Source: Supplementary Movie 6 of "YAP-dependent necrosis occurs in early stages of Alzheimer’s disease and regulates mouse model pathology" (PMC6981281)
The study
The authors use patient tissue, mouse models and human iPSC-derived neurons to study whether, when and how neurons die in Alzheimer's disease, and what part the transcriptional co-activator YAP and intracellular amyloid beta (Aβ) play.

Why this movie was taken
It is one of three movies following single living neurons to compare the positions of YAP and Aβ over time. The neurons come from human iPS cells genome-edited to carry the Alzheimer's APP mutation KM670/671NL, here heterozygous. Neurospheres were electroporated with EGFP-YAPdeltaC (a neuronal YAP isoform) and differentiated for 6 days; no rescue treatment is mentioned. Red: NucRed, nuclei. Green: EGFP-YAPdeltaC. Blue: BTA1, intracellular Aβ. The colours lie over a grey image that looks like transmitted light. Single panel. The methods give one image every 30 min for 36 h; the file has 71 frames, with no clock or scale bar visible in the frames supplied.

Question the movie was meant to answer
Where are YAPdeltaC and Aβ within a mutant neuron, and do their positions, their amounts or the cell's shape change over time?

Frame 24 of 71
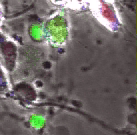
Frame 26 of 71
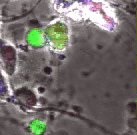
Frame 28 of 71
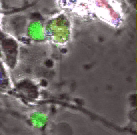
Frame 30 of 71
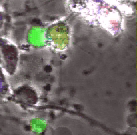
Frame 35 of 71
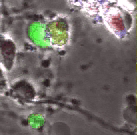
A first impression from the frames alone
Aβ stays sorted away from the YAPdeltaC-filled bulge for about 24 h. Seen: BTA1 remains as speckles within a narrow, partly refractile strip between soma and bulge, and almost none enters the bulge although it enlarges several times. Inference: soluble YAPdeltaC passes while Aβ stays in organelles or aggregates, so most late YAPdeltaC is not in a visible Aβ store. This fits poorly with simple trapping of all YAPdeltaC by Aβ, although Aβ below detection or unstained oligomers remain possible.

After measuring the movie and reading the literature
Amyloid stays in dying neuron's body, not balloon
As a neuron with an Alzheimer's mutation dies and swells into a balloon, the YAPdeltaC protein fills the balloon while the visibly stained amyloid stays behind beside the nucleus, which the authors already show and describe.

What cannot be tested comes first. These files are compressed colour overlays of three cells, with no mobility test, EGFP-only control, organelle marker in the same cell or raw BTA1 channel. They show where concentrated stain is, not why.

In Movie 6 a neuron with the APP mutation rounds up, loses green from its soma and, from frame 23, pushes out a bulge filled with EGFP-YAPdeltaC. The bulge grows about fourfold. The first reader noted that BTA1-stained Aβ does not follow, and the pixels agree. The bulge interior has no blue-positive pixels in 46 of 48 frames, and 6-7 pixels in the other two; the strip between bulge and soma has some in 48 of 48, in a fixed column, with none in a cell-free area. At 30 min per frame this is 23.5 h.

The bulge result repeats in Movies 4 (31 of 31 frames) and 5 (56 of 56), so in 3 of 3 cells. Retention of a visible patch holds in 2 of 3: in Movie 5 it fades below threshold.

Three measurements limit this. First, in the same cell blue was visible at green up to 142, but the bulge in frames 24-34 was brighter, 149-170, so masking is directly tested only later. The paper's separate BTA1 panels make masking unlikely in Movie 4's cell. Second, the pre-bulge patch spread over a 700-pixel bulge would give about 5 units per pixel, too little to see, and the patch did shrink as the bulge appeared. Third, in the EGFP-free Movie 9 the balloon was nearly empty of BTA1 at two frames but 7% and 22% positive at two others, where my disk touched the soma.

The simplest reading is that mobile YAPdeltaC flows into a fluid-filled protrusion while Aβ stays in aggregates or crowded organelles. That is inference. Whether the protrusion is ballooned ER, as the authors argue from an ER-tracker rim, or a cytosolic bleb stays open.

The paper already reports this, citing Movies 4-6: on ballooning YAP shifts into the protrusion 'while cytoplasmic Aβ remained as aggregates', and Fig. 8b prints a blue-free balloon. The reader's objection to trapping of all YAPdeltaC therefore meets a stronger claim than the paper makes. Some green granules stay with Aβ in Fig. 8b, and the reporter is overexpressed.

Left as new are a measured blue value in the bulge and the neck position of Aβ in one cell. Confirmed, already in print, low interest.

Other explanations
(a) Bright EGFP masks concentrated blue: about 5%. Against: cyan pixels in the same cell at green up to 106-142, blue-only panels of Fig. 8b, EGFP-free balloon in Movie 9. For: early bulge green (149-170) exceeds that control.
(b) Dilute Aβ or BTA1-negative oligomers enter the bulge unseen: about 35%, compatible with the best explanation. For: expected spread signal 4.5-5.7 units at most for a 700 px bulge; patch shrinks at frame 24-25; faint BTA1 haze after ER rupture in Supplementary Fig. 13 (by eye).
(c) The strip is phase-halo or nuclear-edge artefact: about 10%. For: it lies on refractile material. Against: cell-free hits 0.0, and it continues the cyan patch seen on that side before bulging.
(d) The bulge is another cell or debris: about 5%. Against: it arises against the soma at frame 23 and grows; similar in two other movies.
(e) Compartment: ballooned ER (authors; ER-tracker on the rim, Fig. 6b) or cytosolic plasma-membrane bleb, which a soluble fusion protein would enter without crossing a membrane (established knowledge). Undecided.

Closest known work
PMC6981281 (opened): the source paper; same movie and same observation in text and Fig. 8b. What is left: a bulge blue measurement (3 of 3 cells) and the neck position of Aβ in one cell. PMC8251586 (opened, passages): same group's review; intracellular amyloid traps YAP in ER and Aβ remains after death; in the passages read, nothing on Aβ in the balloon. PMC5341362 (opened, passages): TRIAD with extreme ER expansion in Huntington's disease; no Aβ in the passages read. PMC10329692 (not opened, search abstract only): blebbing in stressed neuronal cells; no YAP or Aβ in the abstract shown.

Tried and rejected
Spliced or repeated frames: none. Early interior hits: loose mask; strict mask leaves 2 of 48 frames with 6-7 px. The whole-field cyan control was replaced by one limited to the central cell, which narrowed the claim. Its frame-16 patch sum (20,323) includes neighbouring debris and was not used. Blue channel alone is dominated by the grey image. The earlier left bulge and bottom blob also lack blue, except 3 of 386 px in one sampled frame. Searches on blebs found nothing closer.

